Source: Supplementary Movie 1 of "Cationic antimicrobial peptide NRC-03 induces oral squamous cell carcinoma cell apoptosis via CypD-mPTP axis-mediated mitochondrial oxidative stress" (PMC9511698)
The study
The authors apply NRC-03, a positively charged 26-residue antimicrobial peptide from winter flounder skin mucus, to cultured human oral squamous cell carcinoma cells and to normal human oral keratinocytes (HOK), and test how it interacts with the cells and what it does to them.

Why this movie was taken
It is the cancer-cell half of a live-imaging pair; Movie 2 is the same experiment on HOK cells. CAL-27 oral carcinoma cells (label in the frame) are treated with 45 µg/ml NRC-03 tagged with the red dye TRITC. Red shows where the labelled peptide is; blue is Hoechst 33342, marking nuclei; where both overlap the colour looks pink or magenta. The grey background appears to be a transmitted-light image (not stated). Single panel, confocal microscopy, one image every 30 s for 1 h according to the paper; the printed clock runs from 5:48:38 to 6:48:03 AM. The exact moment of peptide addition relative to the first frame is not stated. Scale bar 50 µm.

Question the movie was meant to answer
Where is the labelled peptide relative to the cells and their nuclei over the hour, how does this change with time, and does the appearance of the cells change?

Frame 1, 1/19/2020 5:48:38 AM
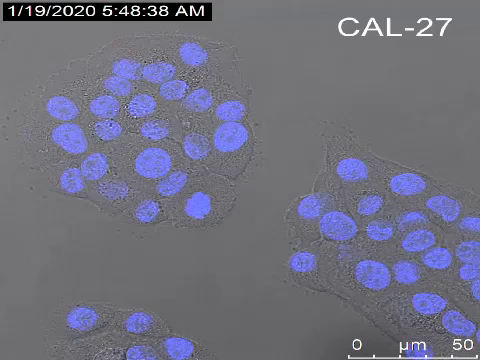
CAL-27 cells are oral squamous carcinoma cells that still grow as an epithelium, in cohesive islands whose outer cells spread thin lamellae over the substrate. An intact plasma membrane maintains their ion gradients and volume and limits entry of large charged molecules. NRC-03 challenges that barrier: cationic peptides are drawn to anionic surface groups. In fibroblast lines, loss of heparan and chondroitin sulfate makes cells less sensitive to NRC-03, whereas stripping O-sialoglycoproteins from breast cancer cells changes little (PMC3262215). The TRITC tag will show whether the peptide stays at the surface, enters the cytoplasm, or reaches the nucleus, where nucleic acids offer further negative charge.

At this point the cells look healthy and essentially peptide-free. No clear TRITC signal outlines membranes or fills cells, so the peptide has either not been added or not yet accumulated detectably. The islands are flat and closely joined, with broad margins, fine perinuclear granules and no obvious blebs or swelling. Most nuclei are smooth ovals with mottled Hoechst-stained chromatin, typical of interphase; Hoechst crosses intact membranes, so this staining does not imply damage. One cell at the lower edge of the upper island has compact, uniformly bright, lobed chromatin, probably mitotic chromosomes, suggesting that the culture is proliferating. Fainter nuclei probably lie partly outside the focal plane.

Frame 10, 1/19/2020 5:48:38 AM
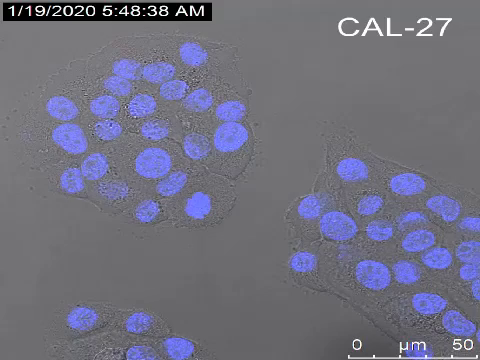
The CAL-27 cells did not visibly change, and because the clock still reads 5:48:38 AM, this is the same time point rather than evidence that they stayed stable. The islands keep their margins and cell-cell contacts, the nuclei keep their outlines and chromatin texture, and no TRITC-labelled peptide stands out at membranes, in cytoplasm or over nuclei. The cells therefore still provide only a baseline for judging later peptide binding, entry or damage. The absence of signal cannot yet be read as resistance to NRC-03 or as a delay in binding.

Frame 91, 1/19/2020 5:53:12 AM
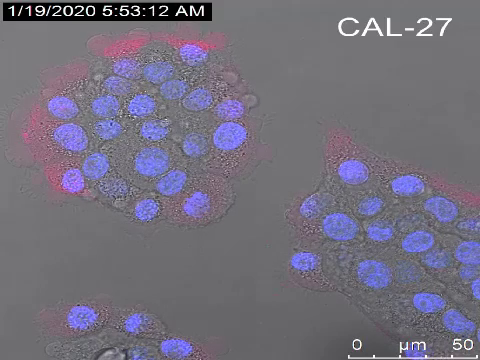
NRC-03 is breaching the CAL-27 barrier from the outside of each island inward. TRITC signal first appears faintly on the outer lamellae within about 1-1.5 minutes, then builds through the marginal cells while most interior cells stay nearly unlabelled. Edge cells probably expose more free membrane, whereas packed neighbours and cell-cell junctions limit access to the interior.

Entry differs from cell to cell. In an edge cell at the lower left of the upper island, peptide signal overlaps the nucleus by 5:51, suggesting that it has crossed the cytoplasm and bound nucleic acids, although peptide on overlying membrane could contribute. The presumed mitotic cell fills diffusely, and as it does so, from about 5:51:40, its compact chromatin loosens into an irregular, striated mass, so its chromosomes probably disperse as ions or peptide enter; a focal shift is the alternative.

Peripheral cells become more granular, and rounded, pale-to-labelled blebs swell from the upper island's margin as labelling rises. This fits membrane damage, with ion and water influx and membrane lifting off the actin cortex. Such speed favours direct permeabilisation over endocytosis alone, but does not establish cell death.

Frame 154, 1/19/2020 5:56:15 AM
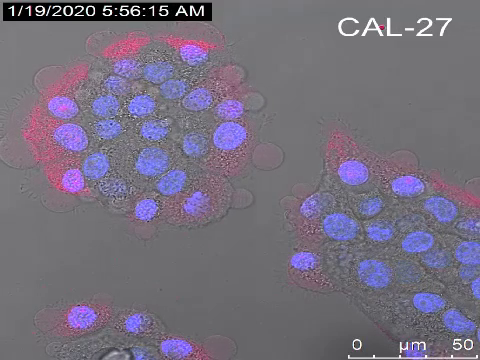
The CAL-27 edge cells are losing volume control: blebs that were small at 5:53 swell into smooth domes around all three islands, some nearly as wide as a nucleus. They enlarge steadily over three minutes without obvious retraction. Motility or early apoptotic blebs in other cells are usually pulled back by actomyosin within a minute or two (PMC4632591 gives 1-2 min), so this fits osmotic swelling through a leaky membrane, with too little cortical contraction to reverse it. Two domes on the upper island's upper margin already pale slightly inside, which may be a first sign of leakage.

NRC-03 keeps accumulating in the same marginal cells, becoming grainy in the cytoplasm while the blebs stay pale. The peptide is therefore probably held by organelle membranes, RNA or other anionic structures, with the blebs containing mostly dilute fluid. In one left-edge nucleus, TRITC signal sharpens into a central spot lying over a Hoechst-poor area that was there before treatment. It is probably an RNA-rich nucleolus, which strengthens the case for nuclear entry.

Most interior cells remain weakly labelled and unblebbed, so neighbours are not yet following the edge cells. Even labelled interphase nuclei keep their size and outline, without visible pyknosis or fragmentation.

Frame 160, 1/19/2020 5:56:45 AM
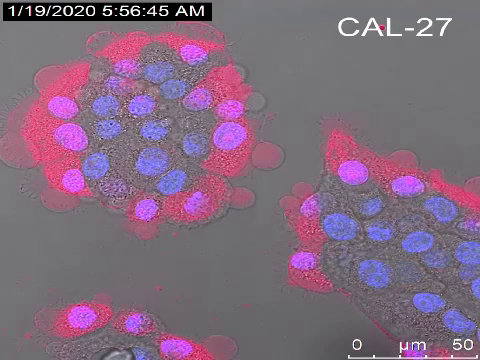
The already leaky CAL-27 edge cells show an abrupt rise in NRC-03 signal within one 30 s interval, but the rise is mostly not biological. Faint and moderate cytoplasm, nuclei and most blebs all brighten by a similar factor of about four, together in all three islands, whereas earlier steps added only a few per cent. A change in detection or display gain explains this most simply; added peptide could contribute but cannot be separated. It should not be read as a sudden loss of membrane integrity. Left-edge cytoplasm now lies near the display ceiling, so further uptake there would be hidden.

The pattern still carries information. Labelled cells meet grey neighbours at sharp borders, so peptide seems to enter cell by cell rather than spread through junctions; known gap-junction limits of roughly 1 kDa would also exclude it. A dome on the upper island's upper margin brightens only about half as much as other blebs and shows a ragged, TRITC-rich rim, so its contents are probably already escaping through torn membrane. One right-side bleb stays nearly unlabelled, so bleb contents differ. Most others hold less peptide than cytoplasm, where binding sites probably concentrate it.

A few nuclei just inside the rim now show signal that may simply have been too faint before. Blebs and nuclei barely change size, so swelling has not accelerated with the signal.

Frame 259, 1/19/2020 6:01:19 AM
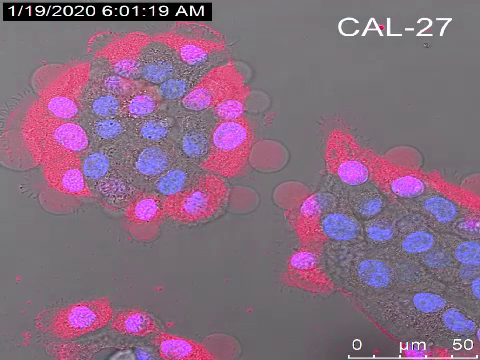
The CAL-27 edge cells are approaching a swollen plateau in some blebs while others begin to leak, and peptide entry continues. The large bleb on the upper island's right side widens by roughly a quarter, mostly by 5:58:17, then slows; if it is near-spherical, that nearly doubles its volume. On the neighbouring island's left edge, a cluster of small blebs gives way to one large sphere, by fusion or by one outgrowing the others. The slowdown probably reflects fading osmotic drive or limited spare membrane. On the upper island, domes at the upper, far-left and lower-right margins lose tint, so their membranes are probably becoming permeable enough to let unbound peptide escape.

NRC-03 keeps accumulating wherever the display is not saturated: right-side edge cytoplasm gains about a fifth, and several edge nuclei gain 20-40%. Only the brightest cytoplasm looks flat, which says nothing about saturated binding. A previously grey cell of the lower island fills strongly. In the upper island's interior, one cell's cytoplasm and nucleus gradually gain signal while adjacent neighbours stay unlabelled, so an interior position delays entry but does not prevent it. Its exposed upper surface is a plausible route. Nuclei, including labelled ones, still show no clear shrinkage or fragmentation.

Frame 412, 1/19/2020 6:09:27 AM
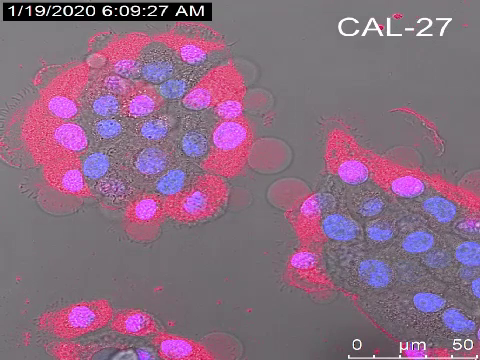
More CAL-27 blebs are failing, so the swollen plateau is not uniform. On the upper island's upper-left margin, a smooth, faintly labelled dome loses its tint gradually from about 5:59 and by 6:05 is left as a ragged, TRITC-rich rim. This fits rupture rather than actomyosin retraction: diluted contents escape while the torn membrane binds NRC-03. The broad bleb on the far left also pales to a labelled rim. On the neighbouring island, the upper bleb fades and begins to sink from about 6:08. A thin, curved sheet comes into focus beyond it at about 6:06 while that bleb is still whole and tinted, so the sheet is probably drifting membrane debris rather than membrane shed by this bleb. It then binds peptide within minutes, as exposed membrane would. Other blebs still widen slowly, including that island's leftmost one.

Entry also continues inward. The interior cell noted earlier now has a strongly labelled nucleus and more filled cytoplasm, while most neighbours remain spared. A new small bleb grows at the rim from what looks like the tip of a little-labelled cell, suggesting recruitment of another cell. A few labelled edge nuclei have slightly smaller outlines than at 5:56:45, by up to about a tenth, without fragmentation.

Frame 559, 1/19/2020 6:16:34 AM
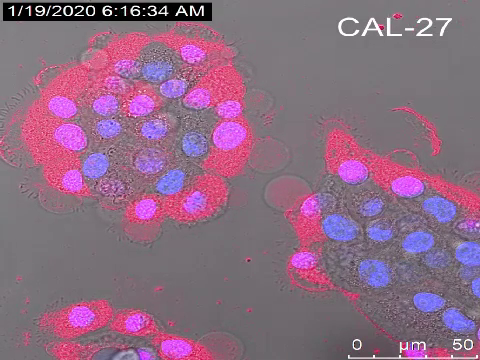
Peptide entry and bleb failure are now progressing side by side in the CAL-27 cells. In the upper island, a nucleus beside a wedge-shaped, previously spared cell gains NRC-03 signal from about 6:13. By 6:15-6:16 TRITC enters the wedge cell's granular cytoplasm and its tip at the rim, while the pale bleb beside the tip breaks down. Swelling before strong labelling suggests that small ions and water leak before much peptide accumulates. Several deeper nuclei also turn faintly positive while their cytoplasm stays mostly grey, probably because nucleic acids concentrate the little peptide that gets in. In one, at the lower left, the first signal is two faint patches over Hoechst-poor areas, probably nucleoli.

The large right-side bleb widens and keeps its tint until about 6:12, then loses nearly half its signal over about four minutes while it begins to shrink, so it probably ruptured or became very leaky. Its parent cell keeps strongly labelled cytoplasm and nucleus, as expected if that peptide is bound rather than free. The neighbouring island's leftmost bleb remains filled and most of that island's interior is still spared.

Several labelled edge nuclei are now about 12-17% smaller in area than at 5:56:45, while most unlabelled nuclei hold their size. This is mild compaction, not pyknosis, and no nucleus fragments.

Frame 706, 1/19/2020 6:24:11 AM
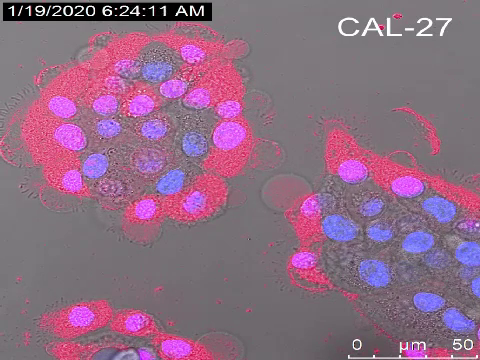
NRC-03 entry into CAL-27 cells has slowed to a gradual nuclear build-up inside the upper island, while the neighbouring island's interior stays largely spared. Beside the recently breached wedge-shaped region, the nucleus goes from mixed to strong TRITC overlap by about 6:20-6:21, and the adjacent granular cytoplasm fills further. A few deeper nuclei also gain signal while their cytoplasm gains only a faint tint, which supports nucleic acids acting as a sink for slowly leaking peptide. The large central nucleus gains a TRITC tint and rim but loses over a third of its Hoechst signal between 6:06 and 6:24, while nearby nuclei do not; its chromatin may be loosening, or it may be leaving the focal plane. A grey, granular cell close to the upper rim still excludes peptide, despite labelled neighbours, so being near the edge does not by itself determine vulnerability.

Swelling has not ended everywhere: a smooth, labelled bleb grows at the upper island's upper-right rim, probably from newly failing volume control. Meanwhile the large right-side bleb shrinks into an irregular, peptide-lined remnant, reinforcing rupture or severe leakage. The neighbouring island's left bleb stays inflated and widens slightly. The most affected labelled edge nuclei are now nearly a fifth smaller than at 5:56:45, still without fragmentation.

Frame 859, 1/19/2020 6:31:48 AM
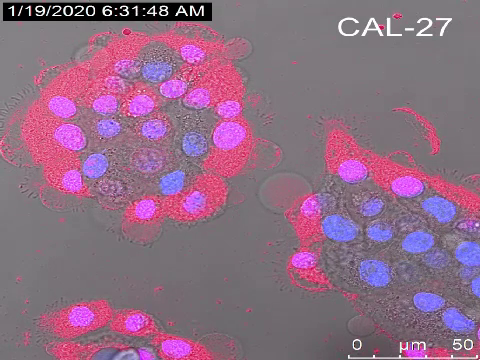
Peptide entry into CAL-27 cells has nearly stalled, but their swelling and slow membrane failure continue. At the neighbouring island's lower-left margin, a pale bleb that was only just emerging at about 6:24 enlarges steadily, apparently from little-labelled cytoplasm. This again fits small ions and water leaking in before much NRC-03 accumulates. That island's large left bleb also widens slightly.

Older blebs fare differently. The upper-right one expands a little and loses only about a sixth of its signal, and those below the upper island and on the lower island also pale while still inflated. Because cytoplasm and nuclei keep their TRITC signal, dilution or escape of unbound peptide is likelier than general bleaching. A pale bleb on the upper island's right margin shrinks gradually rather than collapsing, while peptide-rich flecks gather inside it, probably on torn or folded membrane.

One lightly labelled nucleus near the upper island's base becomes about a tenth smaller and angular, perhaps through compression or early condensation. The earlier shrinkage of labelled edge nuclei has almost stopped, and the spared granular cells still largely exclude peptide.

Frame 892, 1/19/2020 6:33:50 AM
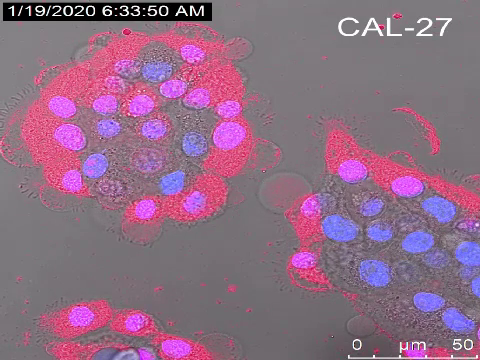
The CAL-27 cells did not visibly change over these two minutes, so the islands seem to have settled into two states. Leaky cells keep NRC-03 in their cytoplasm and nuclei without further obvious gain, while grey granular neighbours still exclude most of it across the same sharp borders. This stability fits peptide held on internal binding sites, with few new membranes failing.

The large left bleb and the newer lower-left bleb on the neighbouring island stay inflated at nearly constant size, suggesting that their osmotic drive is largely spent. Labelled edge cells neither pull blebs back nor ruffle or reshape their margins, as expected if ion gradients and ATP have been lost, though neither is measured here.

The angular nucleus near the upper island's base shrinks no further, giving no added support for progressive condensation. No other nucleus fragments, and no additional cell clearly becomes peptide-positive.

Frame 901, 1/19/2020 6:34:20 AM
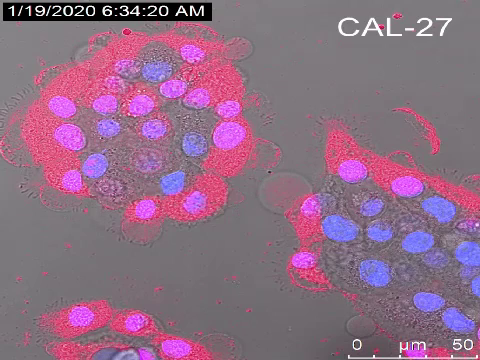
The CAL-27 cells did not visibly change over these 30 s, which extends the plateau without adding a new step. The inflated blebs, including the pale one below the upper island, neither grow, retract nor burst, and no grey cell becomes peptide-positive.

One interior nucleus is informative: at the upper island's lower left, surrounded by weakly labelled cytoplasm, it holds NRC-03 mainly in two discrete patches rather than throughout its chromatin. The patches have been there since about 6:16, so this is a lasting state, and they lie over areas that were already Hoechst-poor before treatment. They are therefore probably nucleoli, whose dense RNA would bind a cationic peptide before the rest of the nucleus fills; peptide on membrane above or below would not be expected to match those areas. The angular nucleus nearby keeps its size and shape, so there is still no sign of progressive condensation.

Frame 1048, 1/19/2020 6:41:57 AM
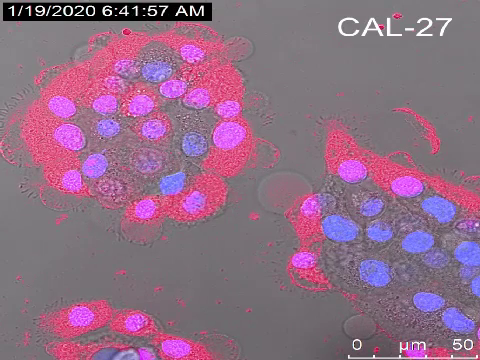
Peptide entry into the CAL-27 cells creeps on at a few leaky interior sites rather than having stopped. In the upper island, the faintly tinted cell at the lower-left rim slowly gains NRC-03 signal in its cytoplasm and around its nucleus, and a central cell's nucleus and surrounding cytoplasm become more strongly labelled. The nearby nucleus with discrete TRITC patches also gains a more general tint, which fits nucleoli binding peptide first and chromatin following. The spared granular cell close to the upper rim takes up a faint tint too, so its exclusion is relative. Such gradual gain suggests limited leakage, unlike the rapid filling of edge cells.

The angular nucleus near the island's base becomes narrower and more pointed while staying mostly Hoechst-stained. That revives the possibility of slow condensation, although squeezing by its labelled neighbours would look similar.

On the neighbouring island, both left-side blebs widen slightly, so some osmotic drive remains. Bleb remnants on the upper island's right side lose TRITC signal, while most of the neighbouring island's interior still excludes peptide.

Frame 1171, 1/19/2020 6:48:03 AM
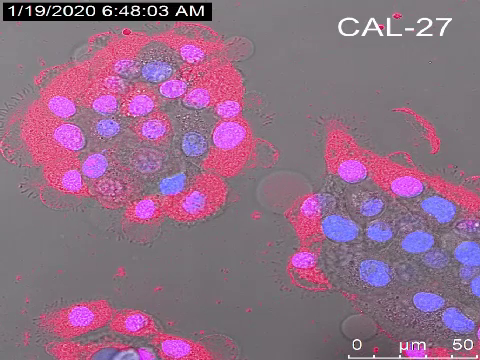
The CAL-27 cells end the hour with only slow leakage still under way. In the upper island's lower left, the nucleus that first held NRC-03 in discrete patches gains a more even TRITC tint by about 6:45, while its patches stay visible and its surrounding cytoplasm remains mostly grey. This supports gradual filling of chromatin after the preferred sites, probably nucleoli.

The bleb below that island steadily loses tint but keeps its dome shape, whereas its parent cell stays strongly labelled. Loosely held peptide is probably escaping through leaky bleb membrane, without collapse. The neighbouring island's two left blebs widen very slightly, so swelling has almost ended.

The angular nucleus changes little, leaving compression as likely as condensation. Most labelled edge nuclei end about 10-20% smaller than at 5:56:45, whereas unlabelled nuclei in the neighbouring island keep roughly their size, so peptide entry or ion imbalance may compact chromatin mildly. After an hour, peptide fills most edge cells and some interior ones, but many interior cells still largely exclude it. Persistent swelling with modestly shrunken, unfragmented nuclei fits membrane-lytic injury better than classical apoptosis, though death itself was not measured.

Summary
CAL-27 cells depend on an intact plasma membrane to hold their ion gradients and volume, and NRC-03 breaches that barrier cell by cell. At 5:48:38 the islands are flat, cohesive and free of visible peptide. TRITC signal appears on the outer lamellae within about 1-1.5 minutes, overlaps an edge nucleus by 5:51, and by 5:56:15 marks most edge cells, whose blebs swell without retracting, as expected from osmotic water entry. The roughly fourfold jump at 5:56:45 affects all islands and compartments alike and is most simply a change in detection or display. From that time on, blebs fail one after another: some pale, rupture or shrink to peptide-rich remnants, while others stay inflated. Entry reaches some interior cells of the upper island between about 6:00 and 6:24, then slows to a creep. At 6:48:03 edge cytoplasm and nuclei remain labelled, probably because peptide is bound to nucleic acids and other anionic sites, while many interior cells still largely exclude it.

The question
The movie answers this clearly for overall distribution and cell appearance, but only partly for nuclear location and mechanism. Peptide is undetected at 5:48:38, lies on and in edge cells by 5:56:15, and strongly overlaps their cytoplasm and nuclei by 6:16:34. Further entry into upper-island interior cells shows at 6:33:50 and 6:48:03, while the neighbouring island's interior stays mostly unlabelled. Cells become granular, bleb and swell. No nucleus fragments, but most labelled edge nuclei end about 10-20% smaller than at 5:56:45, one nucleus becomes angular and one large interior nucleus loses Hoechst signal. A single optical plane cannot fully exclude peptide above or below nuclei, although patches over Hoechst-poor areas favour true nuclear entry. Pore formation, death and cancer selectivity are not tested here. In the companion movie, HOK cells also bleb and take up TRITC signal, apparently more faintly, so neither response is unique to cancer cells; detection settings are not stated.

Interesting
First, fine fibres fringe the edge cells from about 5:50:39, and on the upper island's left the granular cytoplasm draws back about 3-4 µm by 6:01. They resemble retraction fibres, and calcium-triggered contraction is possible. However, dark spots lie at similar places at the start and blebs fill the same space, so older adhesions and membrane lifting could explain them. I am moderately confident of the withdrawal, much less of its cause. Calcium imaging with calcium-free medium or blebbistatin would test it.

Second, the presumed mitotic cell loses its compact chromatin from about 5:51:40, as peptide enters; it remains mottled and never divides. Ion imbalance or peptide binding could disperse chromosomes, though normal mitotic progression or a focal shift is possible. Confidence is moderate. Histone-tagged cells in z-stacks, with and without peptide, would distinguish these.

Third, some cells bleb before filling with peptide, and some nuclei show patches before general label. Small-ion leakage may precede peptide passage, with nucleoli binding first. Confidence is moderate for both the order and the sites, because the patches lie over areas that were Hoechst-poor beforehand. Dyes of graded size and a nucleolar marker, with RNase treatment of fixed cells, would test both.

